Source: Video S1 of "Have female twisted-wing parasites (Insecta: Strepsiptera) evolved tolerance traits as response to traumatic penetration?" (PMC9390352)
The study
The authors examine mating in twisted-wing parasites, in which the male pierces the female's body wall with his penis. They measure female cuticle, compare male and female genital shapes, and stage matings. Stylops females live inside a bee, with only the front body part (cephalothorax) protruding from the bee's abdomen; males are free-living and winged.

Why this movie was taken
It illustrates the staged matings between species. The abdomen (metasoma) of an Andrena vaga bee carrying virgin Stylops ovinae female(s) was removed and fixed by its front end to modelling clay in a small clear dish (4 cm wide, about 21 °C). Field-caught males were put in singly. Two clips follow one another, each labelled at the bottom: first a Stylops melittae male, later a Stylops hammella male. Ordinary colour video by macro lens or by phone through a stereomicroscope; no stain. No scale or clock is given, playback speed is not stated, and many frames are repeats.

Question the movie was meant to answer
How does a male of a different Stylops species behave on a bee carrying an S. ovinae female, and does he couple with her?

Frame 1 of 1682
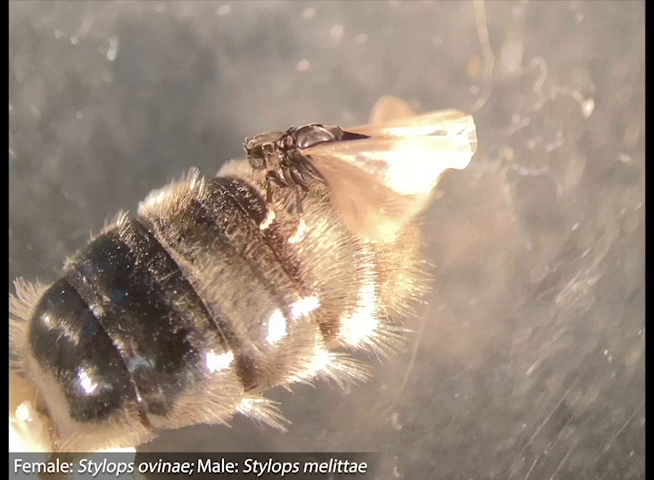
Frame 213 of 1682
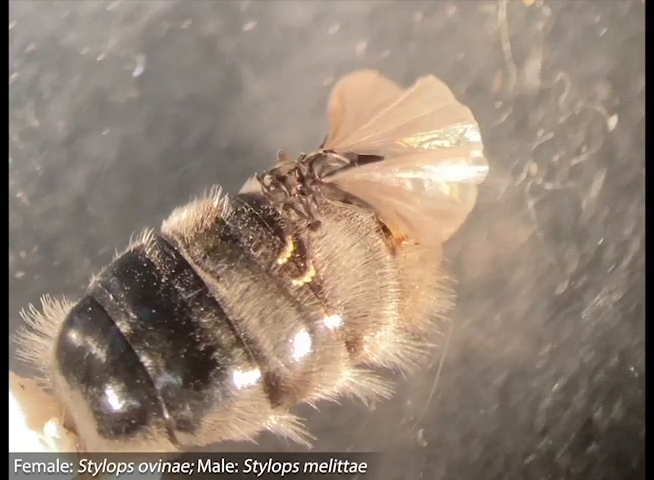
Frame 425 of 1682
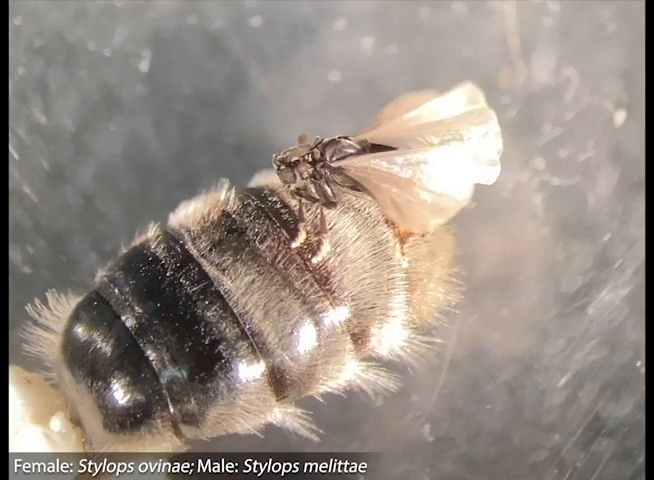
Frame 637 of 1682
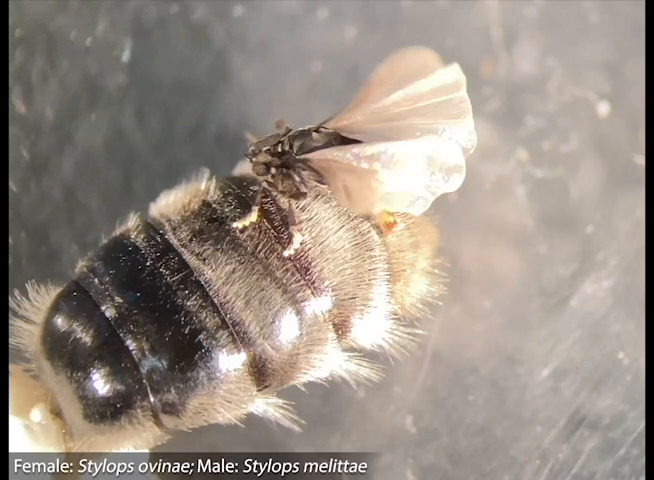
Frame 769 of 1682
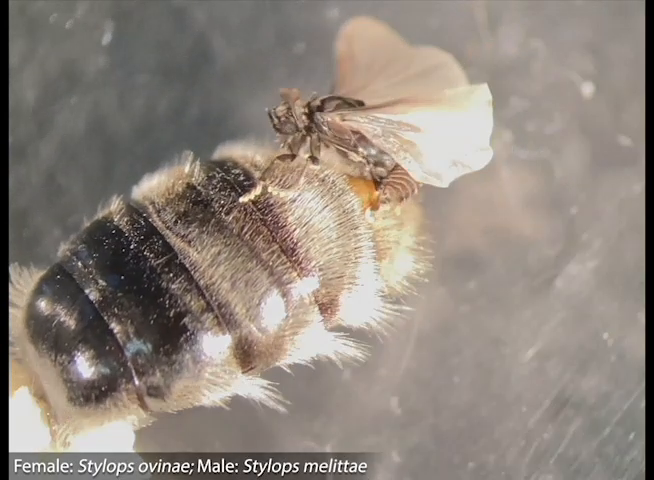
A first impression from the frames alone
Recurrent rise-and-lunge cycle, with the abdomen curled to her when high and straightened or hidden when low. Tall curled postures appear at 48, 144, 287, 383 and 622; low postures with the abdomen straight or covered appear at 192-213, 425, 637 and 669. In filmed S. ovinae pairs the male perforates quickly and then stays anchored (PMC4850473), so repeated pitching is not simply that sequence. Inference: it may be repeated attempts to seat the penis, thrusting that uses the legs as levers, copulatory courtship, or a male failing to fit a foreign female.

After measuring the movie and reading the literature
Mismatched male repeatedly curls, then lunges forward
In one filmed pairing, a male twisted-wing parasite on a female of another species curled his abdomen to her about ten times in irregular bouts, most ending with the abdomen straightening and the body dropping forward, which fits repeated failed tries to lock his penis in place but could also be normal behaviour.

What could not be tested comes first. There is no film here of a Stylops melittae male on his own female, so nothing in this movie can show that his movements result from mismatch. The film shows one male. The penis is not visible, and playback speed is unknown.

A Stylops male must pierce the female inside a pocket on the small part of her body that protrudes from the bee. The first reader saw this male rise with his abdomen curled to the foreign female, then drop with it straight or hidden. After removing camera drift, body height varies far more than the bee's residual jitter (SD 7 against 1 px). The curled abdomen is lost from view ten times at irregular intervals (36-117 frames). By eye, it is really uncurled in nine of these and merely covered by a wing in one.

The full cycle is less uniform than described. Within 24 frames of losing the curl the body falls by more than 5 px in 8 of 10 bouts, against about 4 expected by chance. A stricter fixed-window test finds a fall in only 4 of 10 and a rise at the start in 5 of 10, and average height with and without the curl hardly differs. On average curl leads height by about 9 frames, in both halves of the clip. So there is a recurrent, loosely ordered sequence, not a fixed cycle. Frames 193 and 637 are not clear lows.

I favour repeated attempts to seat a penis that does not anchor (about 0.55). The authors report that S. melittae males inserted but could not anchor, and that three of six attempts punctured the female at the wrong place (Fig. S1; normal scar in Fig. 3). That each lunge applies force is inference. Their figures disagree on whether this penis is larger or smaller than the conspecific one.

The main rival is ordinary perforation behaviour. In conspecific S. ovinae matings that stage lasts 7-63 s, so the first reader's contrast with a quickly anchored male is too sharp; at normal speed this clip is only about half a minute. The S. hammella clip is not a usable control.

The outcome is already in the source paper, with this movie. Only the count, timing and loose order of the movements are additional, and the nearest conspecific paper's unopened videos may show the same. Filming S. melittae males on both kinds of female would decide.

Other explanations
1. Ordinary Stylops perforation movements made before anchoring with any female (about 0.27). For: conspecific stage lasts 7-63 s. Against: nothing seen; no movement description in the text read, and the earlier paper's videos and supplementary description could not be opened. It overlaps with the best explanation. 2. Trying to pull free of a stuck penis (about 0.08). For: the lunge is away from the female; entanglement is known but very exceptional in S. ovinae. Against: he curls back 10 times and stays. 3. Copulatory courtship (about 0.05). For: recurrence. Against: irregular intervals and variable bouts; not mentioned in the passages read. 4. Irregular slipping and re-gripping (about 0.05). For: bouts vary and a clear body drop fails the fixed-window test in 6 of 10. Against: height follows curl with the same lag in both halves of the clip. 5. Camera or wing artefact: rejected for body height; accounts for 1 of 10 curl losses and exaggerates how long the abdomen seems straight.

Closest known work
Nearest: PMC9390352 (opened, the source): same movie, same outcome (insertion without anchoring). Left as new: only the count, irregular timing and order of the male's posture changes. PMC4850473 (opened): five-stage conspecific S. ovinae mating, perforation 27 s (7-63), anchoring 683 s (n = 4 videos); main text read has no such bouts, its supplementary description and videos were unavailable and may contain them. PMC11076583 and PMC12462235 (opened, passages only): copulation duration with paternity, and paragenital morphology; no such movements in those passages. PMC3235471 (search listing only, not opened): review of genital lock-and-key.

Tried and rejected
Camera drift and repeated frames as cause. Strict rhythm: CV 0.42-0.49, weak autocorrelation. A consistent rise-and-lunge in every bout, as my first draft said: withdrawn after the per-bout counts. Lag-0 correlation of curl and height is weaker, 0.39 against a shifted maximum of 0.33. Female levered up at each lunge: a brown spindle shows more when the stripes are hidden (0.08 against 0.01) but may be the male's hind leg, and the orange edge did not move outward (387 to 380 px), so not claimed. 'S. melittae penis is shorter': withdrawn, Figs 4 and 7 disagree. Counting cycles in the S. hammella clip: tracker failed.

